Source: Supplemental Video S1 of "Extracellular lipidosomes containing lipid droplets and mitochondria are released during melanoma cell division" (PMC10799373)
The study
The authors use FEMX-I cells, an aggressive melanoma line derived from a patient's lymph node metastasis, to ask what kinds of extracellular vesicles these cells produce. They also examine lipid droplets and other cell contents by electron microscopy, confocal microscopy and live imaging.

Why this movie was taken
It is part of the basic description of lipid droplets in living, unfixed cells. Native FEMX-I cells, with no drug or gene silencing, were grown on fibronectin-coated glass-bottom dishes for 24 h and incubated with LipidSpot 610 for 2 h before filming. Red is LipidSpot 610, a dye that accumulates in lipid droplets; grey is phase contrast. It is a single widefield view (20x objective) at 37 °C and 5% CO2. The printed clock is in minutes and runs from 0 to 934, about 2 min per frame over 468 frames. Scale bar 10 µm.

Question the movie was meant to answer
Where are lipid droplets in living FEMX-I cells, and does their distribution change over time as the cells move or change shape?

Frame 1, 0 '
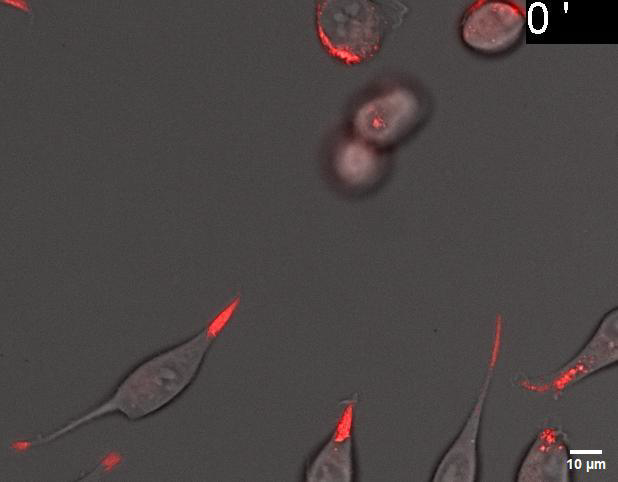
These FEMX-I melanoma cells already hold their lipid droplets in a strongly polarised arrangement, concentrated at cell ends rather than around the nucleus. A lipid droplet is a store of triacylglycerols and cholesteryl esters inside a phospholipid monolayer. It forms at the endoplasmic reticulum, supplies fatty acids for energy and membranes, and in other cells is moved along microtubules by kinesin and dynein. The movie asks whether this arrangement persists as cells crawl and change shape on fibronectin.

The elongated cells extend tapered processes, and LipidSpot 610 fills their tips while the cell body, including the nuclear region, stays nearly unlabelled. One spindle-shaped cell carries label at both ends, so a single pole is not the rule. The cell at the right edge shows separate puncta leading into its process, consistent with individual droplets; the solid signal in other tips is probably packed droplets unresolved at 20x, though other lipid-rich membrane could contribute.

Rounder cells differ: one has a crescent of droplets along its cortex, opposite a thin membrane ruffle, and a touching pair, out of focus and so probably raised off the substrate, shows only a small cluster in one cell. Whether the labelled ends are leading or trailing cannot be judged until the cells move.

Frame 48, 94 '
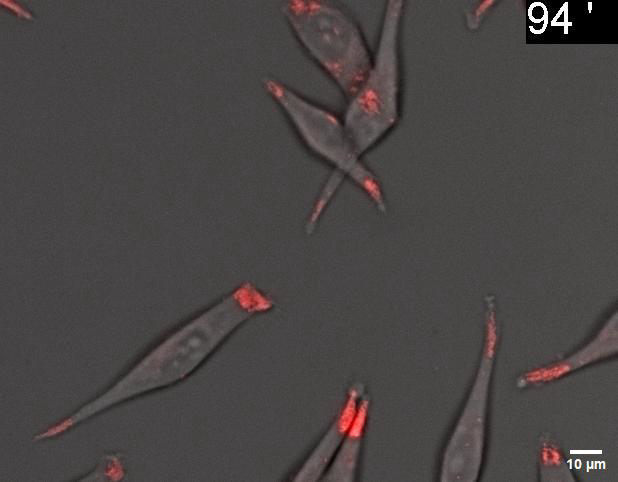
The cells rebuild droplet polarity as they change shape, so LipidSpot-labelled droplets seem to follow the formation of new cell ends. The raised pair is in focus by 32', with droplets scattered near the cortex and at their contact. Both cells flatten by 48', then extend processes that cross, and by 78' droplets have collected in them. The pair could be recent daughters, but no division was seen. The upper cell with the cortical crescent also elongates, and its droplets now occupy both ends.

The spindle cell broadens its pointed labelled end within 16', and its nucleus shifts about 10 µm that way. Its rear tip stays labelled too, so droplets mark both leading and trailing ends.

Kinesin transport along microtubules into growing processes is a probable cause; cytoplasmic flow or local trapping could also contribute. Several processes now show a short droplet-free tip, probably actin-rich, which refines my earlier description of filled tips.

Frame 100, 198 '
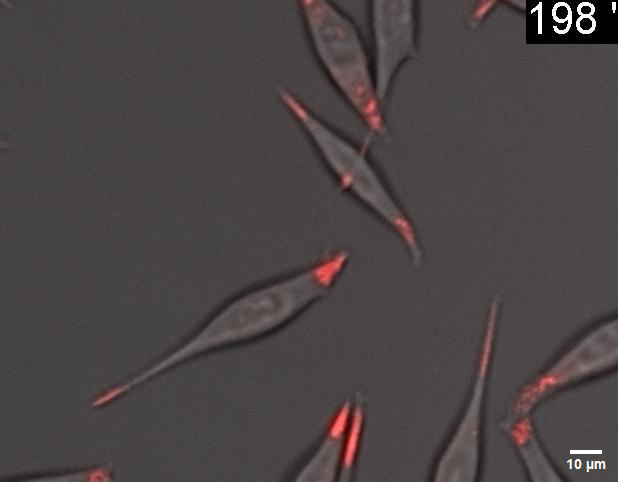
The droplet-rich ends persist through directed crawling, so polarity is maintained while the cells move. The spindle cell's nucleus and leading end advance roughly 25 µm and its rear tip about 20 µm, yet LipidSpot stays at both poles. The leading cluster changes with the tip, from broad to forked, compact and finally wedge-shaped, while thin droplet-free protrusions, probably actin-driven, extend ahead at 164' and 180'. Droplets are probably held behind this zone by microtubule transport balanced against exclusion or crowding.

Of the crossed pair, one cell withdraws. Its process thins to a thread, but the labelled tip lingers beyond its neighbour and recoils only partway by 198'. This suggests that droplets remain in a tip whose adhesions release late; no detachment is visible. The upper cell concentrates more droplets in its tapering lower end.

At lower right, two cells touch first with droplet-free protrusions at about 158-164'; their labelled tips then close up behind and remain apposed. Contact alone does not show lipid transfer.

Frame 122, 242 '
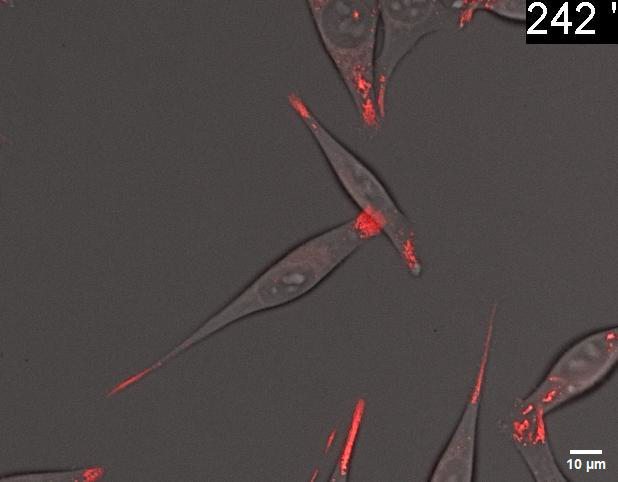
Retraction and advance both carry droplets with the cell ends. The thread of the withdrawing cell from the crossed pair recoils between 198' and 212'. Its labelled tip snaps back beside the upper cell's tip at about 206-210', then from about 220' lies in the withdrawing cell's own taper, so this cell kept its droplets and the tip's adhesions had probably let go. The crossed neighbour briefly extends a droplet-free side protrusion near that site and loses it by 220'. A short-lived protrusion may not last long enough, or contain enough microtubules, to be loaded.

The spindle cell keeps advancing. Its front droplets compact behind thin protrusions, then overlap the neighbour's flank by 242', while its rear tip stays labelled.

At the lower edge, one tail narrows until its label breaks into separate slivers. Whether a thin process still joins them, or material is being left behind, cannot be judged.

Sharper focus at 234–242' resolves several solid-looking clusters into puncta, supporting packed droplets.

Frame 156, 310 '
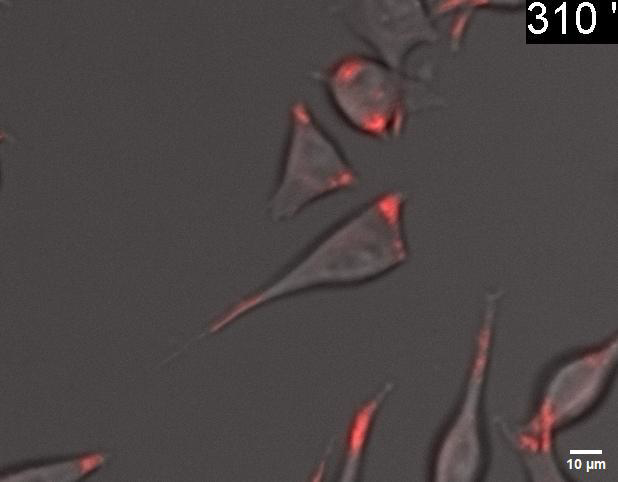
The cells redraw their outlines, and most droplets stay with the old ends while new fronts start empty. The crossed neighbour, overlapped by the spindle cell's front, puts out a ruffle on its opposite flank at 276', then pulls its lower end free as a labelled strand at 298'. Contact may have prompted this repolarisation. By 310' it is triangular: droplets mark the old upper tip and the recoiled lower corner, while the broad new protrusion remains almost unlabelled. Droplet loading therefore lags behind protrusion.

The spindle cell's front widens and slows while its rear label advances about 43 µm, roughly 29 µm of it after 276', leaving a thin, probable retraction fibre. A small droplet spot remains at its lower front corner where the two clusters overlapped; whose droplets these are is unclear.

The upper cell rounds up between 288' and 310', yet keeps opposite cortical clusters. Mitotic entry or simple detachment could explain this; softer focus hides the nucleus. At the lower edge, the detached-looking sliver now lies in a separate thin process, making shed material less likely.

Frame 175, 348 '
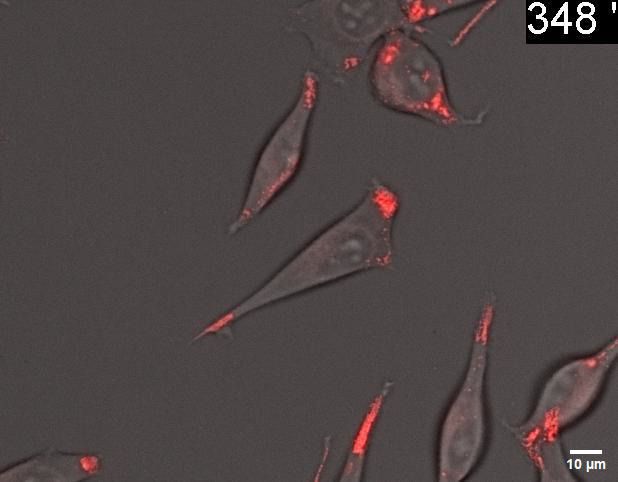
The triangular cell becomes a spindle again and begins loading the end that was empty. Its broad lower protrusion narrows to a point by 328', still nearly droplet-free; between 328' and 336' the labelled corner collapses into the flank. A few droplets then appear behind the new tip, and by 348' puncta trail along the flank toward it. This suggests that droplets freed by retraction are redistributed into a stabilised process, probably along microtubules, though flow during the collapse could contribute. The old upper tip stays loaded.

The upper cell respreads by 316–328', then rounds partly and extends a thin process. Its nucleus, with apparent nucleoli at 348', argues against mitotic entry earlier. Most droplets remain at opposite ends.

The spindle cell stalls: its front slips back slightly while its loaded rear tip re-extends by about 10 µm, back along the path it had just left. The spot at its lower front corner persists as puncta inside its edge after the neighbour has left, so those droplets are most likely its own. Sharper focus by 348' partly accounts for the finer puncta.

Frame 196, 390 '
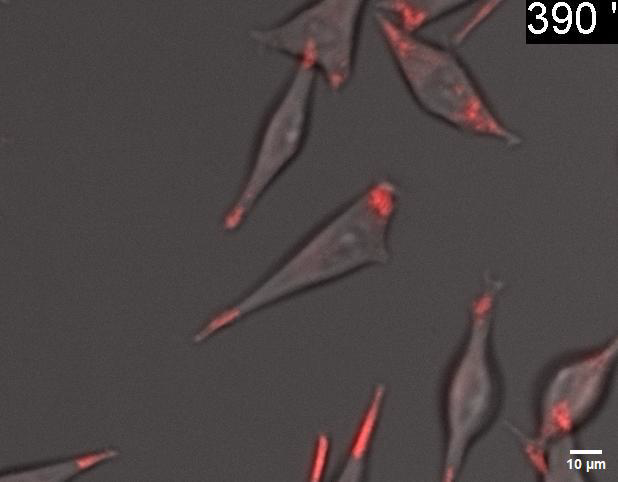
The former triangular cell finishes restoring two droplet-rich poles, which supports redistribution into a stabilised process. LipidSpot puncta spread along its flank at 348' move nearer the new lower tip by 356-362' and form a compact cluster there from about 368', leaving the flank nearly empty. The net shift, roughly 15-20 µm in 20 min, is slow for a microtubule motor, so stop-and-go transport followed by trapping at the tip is probable. Its other loaded tip now overlaps the cell above.

The spindle cell seems to do the reverse. Droplets string along its edge between the front cluster and the lower corner at 356-362', and the corner loses its visible label by 390'. They may have joined the main cluster, though softer focus could hide a few.

The upper cell elongates by 356'. Droplets enter its broad, ruffling lower end, which then tapers around them. The flat cell above narrows to a point around its existing cluster. At lower right, one cell shifts toward its leading process, bringing a labelled rear into view, so moving cells again keep both poles loaded.

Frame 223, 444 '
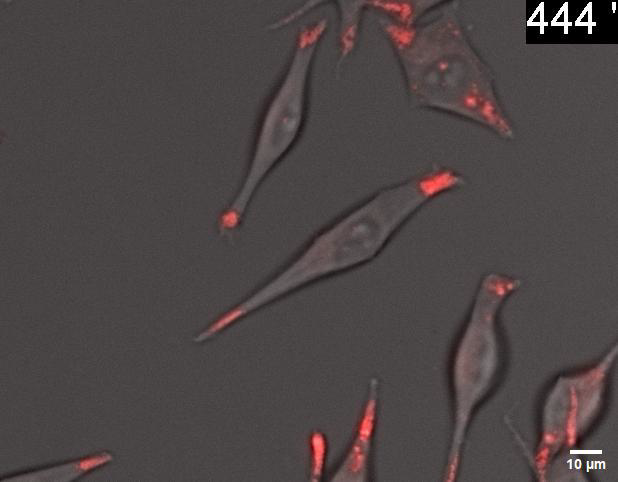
The spindle cell ends its stall by committing to one front. A narrow droplet-free protrusion grows from its labelled front corner by 426' and lengthens to 432'. The LipidSpot cluster then follows abruptly: it stretches along the protrusion at 434' and gathers again near the tip by 436', a shift of about 15 µm since 426', of which 11 µm comes in the last 4 min, while the empty lower corner pulls in. Loading lags again, but only by about 10 min. So many droplets moving together, through a stretched stage, suggests cytoplasm being drawn or squeezed into the new front, probably added to microtubule transport. Slightly better focus at 444' still shows no droplets where the corner was. The rear cluster stays put as the cell lengthens.

The cell at lower right advances similarly: droplets fill its filament-bearing tip and follow it as it turns, while its body moves up behind.

The upper cell instead spreads. Its droplets separate into larger puncta, some scattered and one over or beside the nucleus, though most remain at opposite ends. Flattening may loosen end trapping. The flat cell beside it withdraws its body; its process thins to a thread with a droplet-loaded bead at 434–442', which then recoils still loaded.

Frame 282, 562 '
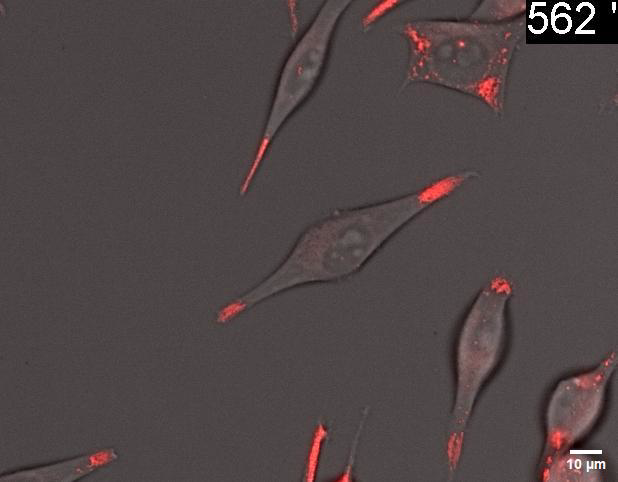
The spindle cell remodels mostly at its rear, so last note's commitment to one front looks premature. Its loaded rear recoils about 8 µm by 480', the nucleus shifts several micrometres rearward, and the droplets then move back out by about 5 µm as the rear end broadens, reaching its edge by 562'. The front cluster barely moves behind short protrusions. Holding both ends loaded for two hours while the body slips back suggests that droplets are actively retained at the ends, whichever way the cell moves.

The former triangular cell crawls away from its lower end. Its compact cluster is drawn into a thin strand that recoils mainly after 542', still loaded, probably as adhesions fail. By contrast, a tapering process at the lower edge empties toward its cell body, leaving a bare thread, so retraction can also withdraw droplets before the process is gone.

The upper cell becomes four-cornered by 504-522'. Its droplets stay mainly in the two older corners, with puncta spreading along its flanks; the new lower-left corner remains empty, so a corner alone does not ensure loading.

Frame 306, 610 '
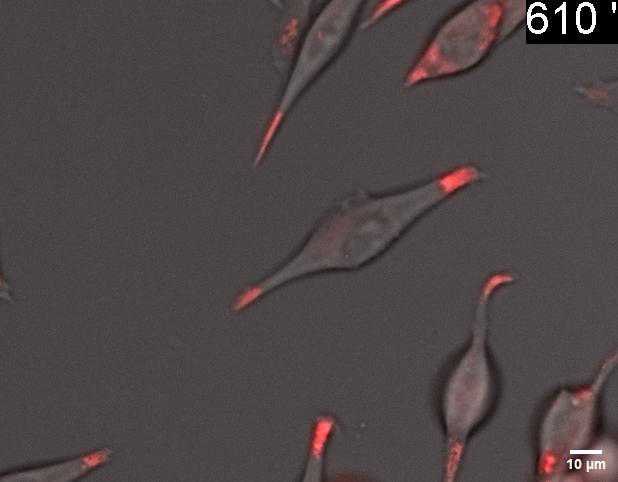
The cells keep turning their longest-lived ends into droplet stores, even when the body moves away. The lower-right spindle cell withdraws its body about 13 µm toward its lower end after 578', drawing the opposite end into a thin, bent process. LipidSpot stays in that tip and the neck is nearly clear, so droplets are not simply carried with the retreating cytoplasm; trapping or continued outward transport is probable.

The lower-edge cell that had emptied its process does the opposite and rounds up. A dark-edged, raised body with out-of-focus label appears from 574' and is round by 586', while its bare thread breaks into unlabelled dots left on the substrate. Mitotic entry is a probable reason; simple detachment would look similar.

The four-cornered cell collapses to a tapered shape. Its loaded lower-right corner pulls in by 586', when droplets line the lower edge, and the formerly empty lower-left corner is loaded by 594-602'. The left-hand cluster probably contributed, so loading may combine shape-driven merging with transport.

The spindle cell moves forward about 6 µm as a whole. The former triangular cell's loaded strand recoils mostly after 594', fastest after 602', consistent with late adhesion release.

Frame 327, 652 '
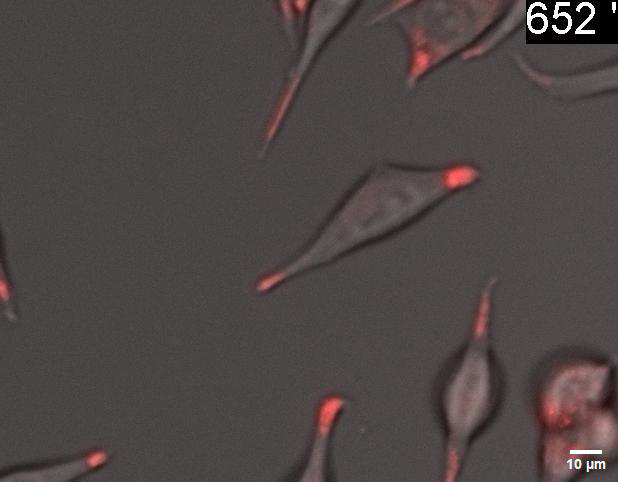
The cells withdraw droplets from thinning processes before the processes themselves are gone. In the lower-right spindle cell, the bent end straightens and its droplets slide about 11 µm toward an almost stationary body, leaving a bare terminal thread. The former triangular cell's strand does the same more modestly. Droplets therefore are not locked at the tip, which weakens my trapping explanation for this process. Inward transport or contractile flow probably empties a tip that is still anchored.

The central spindle cell shows the opposite outcome: its loaded rear recoils about 8 µm and its nucleus moves forward, while the front cluster stays put and becomes compact. Here droplets travel with the whole end.

The cell at the right edge rounds abruptly from about 644', losing sight of its thin process by 652'. Its droplets now lie mainly on one side, near the touching cell. Detachment is likely, though mitotic entry remains possible. The formerly four-cornered cell spreads but keeps its densest cluster in the lower corner.

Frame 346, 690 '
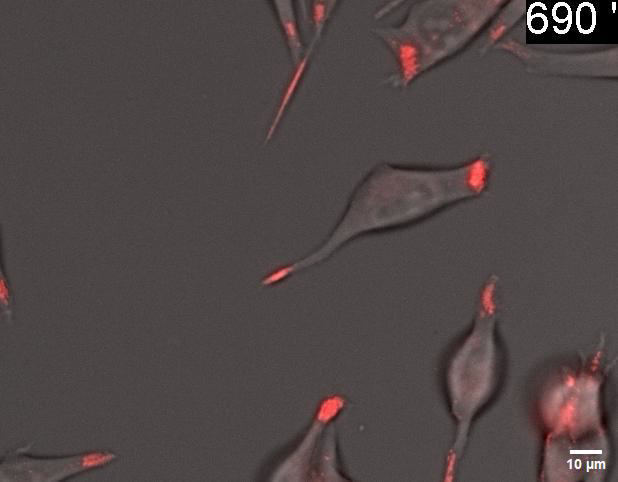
The cells reload or hold their droplet-rich ends as their bodies shift. The lower-right spindle cell reverses its last move: its body and its upper droplets both advance about 6 µm toward the upper tip, the droplets compacting into the previously bare thread. Equal distances suggest bulk flow as well as microtubule transport. Its lower droplets stay behind as that neck empties, so the earlier inward slide was not permanent unloading.

The central spindle cell's front advances about 5 µm and broadens, and its LipidSpot cluster reshapes into a band just behind the edge. Its rear neck thins bare while the loaded tip moves only about 3 µm, probably anchored.

The rounded cell at the right edge disperses its droplets as puncta by 672-678', then gathers many into a line. From about 684' a labelled, filament-bearing process shows at its rim, but the neighbour pressed beneath reaches the same place, so which cell owns it is unclear. Less than an hour of rounding without division does not exclude mitosis. Sharper focus from 672' exaggerates the puncta.

At the lower edge, where a cell rounded up at about 586', thin droplet-free protrusions spread back into view from 674', followed by a process with few puncta.

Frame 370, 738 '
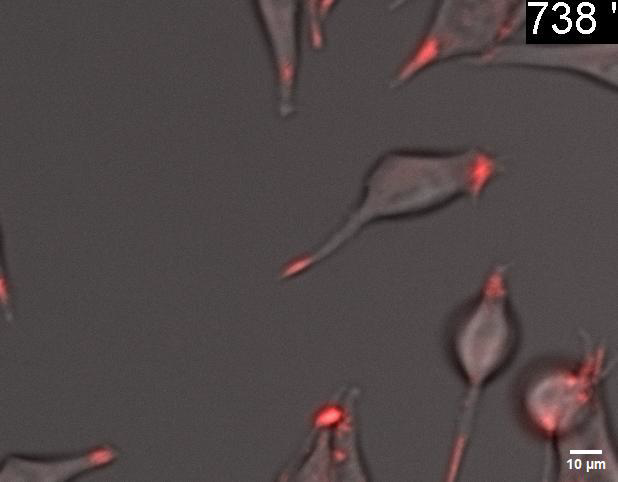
The cells move their bodies and droplet stores partly independently. The lower-right spindle cell's body advances about 10 µm and its upper neck shortens, yet that droplet cluster moves only about 4 µm and the rear droplets stay in a lengthening, thin process. This weakens my bulk-flow reading at 690' and favours droplets held relative to the tips, probably by microtubules or local crowding.

The rounded cell at the right edge stays raised and undivided. Its central droplets disperse, leaving label on the side where a thin thread attaches and, until about 738', near the opposite rim. The filament-bearing process at that rim runs down the neighbour's flank, so it and the droplets inside it probably belong to the neighbour; whether the round cell itself sorts droplets to two sides cannot be judged.

The former triangular cell's strand recoils nearly 30 µm, still loaded, while its neighbour extends a process alongside by about 15 µm; droplets advance a similar distance behind an empty tip. The central spindle cell's rear neck widens by 714-722', then thins abruptly as its body moves forward, leaving both ends loaded.

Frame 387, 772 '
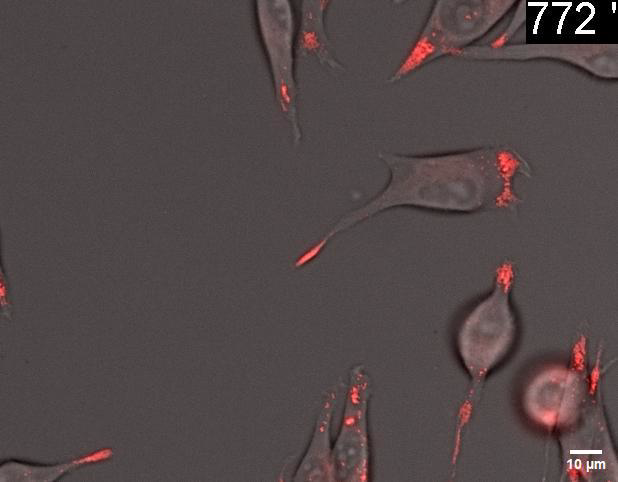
The central spindle cell widens its front and divides its droplet store between two leading corners. A sparsely labelled protrusion opens at its lower front corner by 744'; a few droplets reach it at 742-746', and a string of puncta along the edge is clear from 762', so by 772' a thin trail links two clusters. Sharper focus from about 760' helps reveal them, so the length of this lag is uncertain. The front and loaded rear tip both advance about 5-7 µm; the new upper rear corner stays empty, so it is probably just a retraction point.

The lower-right cell handles its poles oppositely. Its upper droplets move about 5 µm outward with the tip, while the rear store slides roughly 10 µm toward an almost still body, with a few puncta at the neck. Transport along microtubules, set separately in each process, fits better than whole-cell flow.

At the top, a loaded tip beside the former triangular cell's strand spreads into a droplet-free ruffle by 762', its droplets just behind. At the lower edge, two flat cells with scattered puncta now stand side by side near where one cell had rounded up; they may be its daughters, but any division lay out of view.

At the right edge, sharper focus shows that two labelled processes continue into neighbours beneath the raised round cell.

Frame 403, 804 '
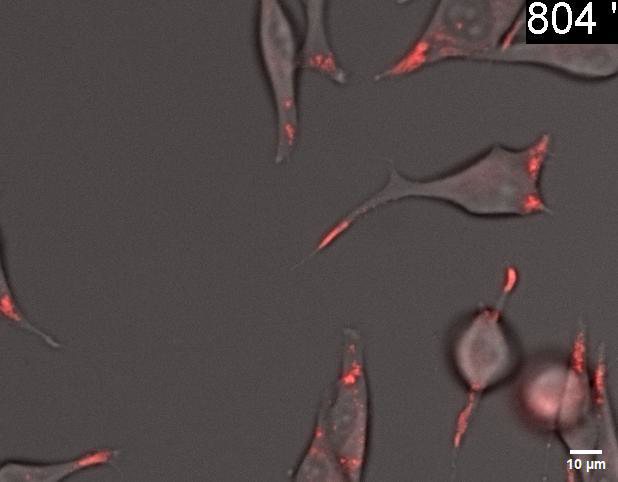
The central spindle cell turns one leading edge into two separately loaded corners. Its two LipidSpot clusters rejoin at 782-788', then separate again as both corners advance and the edge between them stays concave, so the division noted at 772' was settled only now. Its rear recoils about 10 µm, still loaded, alternating between compact, beaded and stretched shapes, probably because tension builds and releases at adhesions.

The lower-right cell rounds further, its length falling from about 1.7 to 1.4 times its width, and shifts a few micrometres downward. Its upper process thins to a stalk: most droplets stay in the nearly stationary tip, while a few collect at the base. The lower droplets withdraw toward the body, leaving a bare thread. Anchorage of one store and withdrawal of the other supports local control at each process; early mitotic rounding is possible, but unproven.

At the left edge, a long process appears mainly after 798' with droplets still at its base, so loading again lags protrusion. The right-hand cell of the lower pair extends about 12 µm, its droplets following behind an almost empty tip.

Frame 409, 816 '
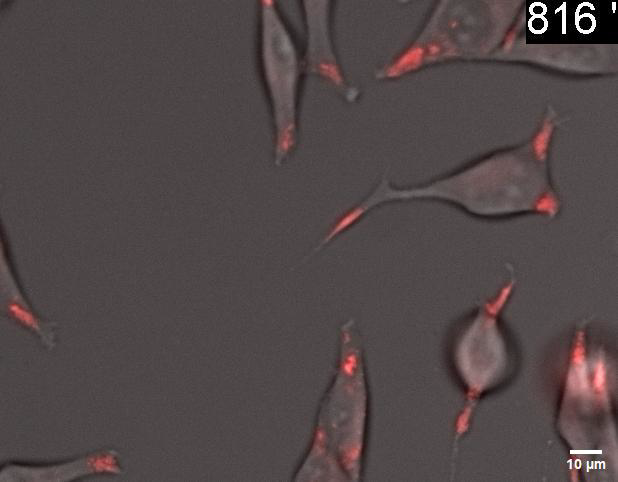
The rounded lower-right cell now withdraws both droplet stores while its body stays almost still. From about 808' its upper store stretches into the stalk and by 816' reaches the body, its centre about 8 µm inward, leaving a bare, curling thread; the lower store moves in by about 4 µm. The anchorage I inferred at 804' was therefore temporary. Inward microtubule transport or contraction of the slackening process could explain this; there is still no division.

The left-edge cell does the opposite: its droplets move about 5 µm into the new process as its tip broadens and shortens slightly, so loading followed protrusion. The central spindle cell's upper corner lengthens by about 8 µm with droplets following, while its loaded rear is drawn forward by about 5 µm.

At the right edge, the raised round cell shifts more than 10 µm over two nearly stationary labelled processes, which strongly suggests they belong to its neighbours, as I suspected at 772'.

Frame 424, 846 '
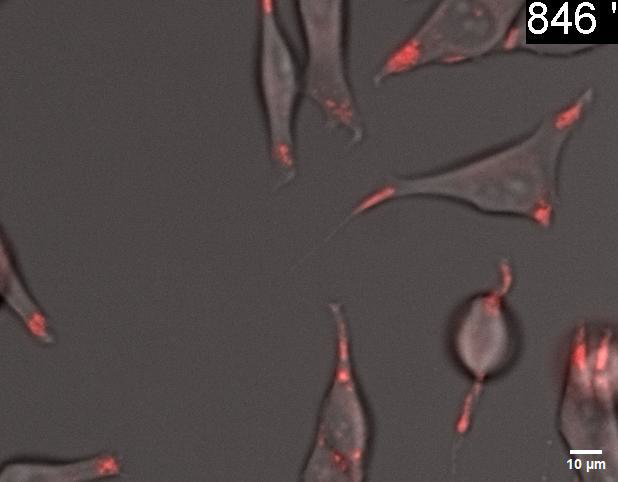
The rounded lower-right cell reverses its droplet withdrawal, so the emptying I described at 816' was transient. Its upper store first compacts at the stalk's base by 826'. LipidSpot then spreads back out along the stalk, and by 840' reaches almost the end of the formerly bare, curling thread, while some droplets stay at the base. The body moves about 4-5 µm the opposite way to the lower store, which stays nearly in place as its neck lengthens. Bidirectional microtubule transport would fit, though squeezing of cytoplasm into the stalk could contribute.

The central spindle cell pulls its loaded rear in by about 12 µm, leaving a thin, probable retraction fibre, as its upper corner advances by a similar distance with droplets behind an empty tip. Its nucleus barely moves.

In the lower-edge cell, a tapering process narrows and lengthens; the densest droplets end up at its base, with puncta strung outward. By contrast, one cell at the top advances about 12 µm behind a broadening end, where its cluster loosens into puncta.

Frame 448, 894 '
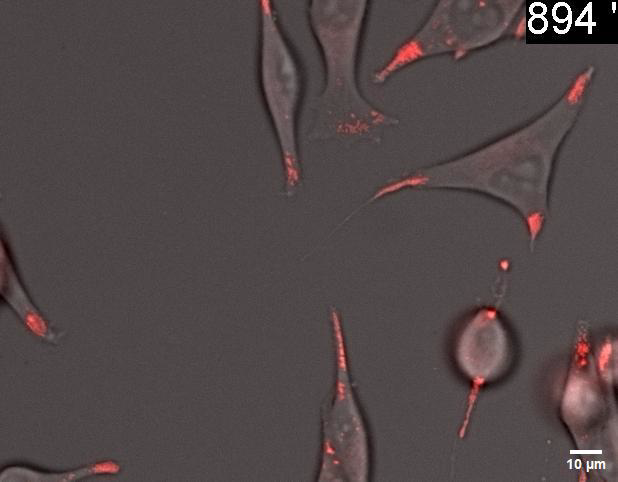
The rounded lower-right cell splits its upper droplet store between tip and base. LipidSpot withdraws from the middle of the stalk by 862', links the two stores again at 878', then clears as the body shifts about 4 µm away, leaving a compact loaded bulb on thin, beaded threads by 894'. Tension thinning the stalk around an anchored tip is probable. The opposite store spreads up to the body, so the outward respreading at 846' was only one swing of the cycle. Rounding while both processes thin to fibres makes mitotic entry an increasingly likely cause, although no chromosomes can be seen. Such a bulb could be shed as a large vesicle, but it still appears tethered.

The lower-edge cell loads its process outward: puncta from the base line up to the tip, without the tip advancing, favouring microtubule transport over carriage by protrusion.

The top cell opens its tapered end into a ruffled fan by 870', and its droplets spread into a loose band behind the edge, consistent with spreading weakening end-clustering. The central cell advances both loaded front corners by about 5-9 µm and draws its loaded rear forward similarly, keeping all three stores.

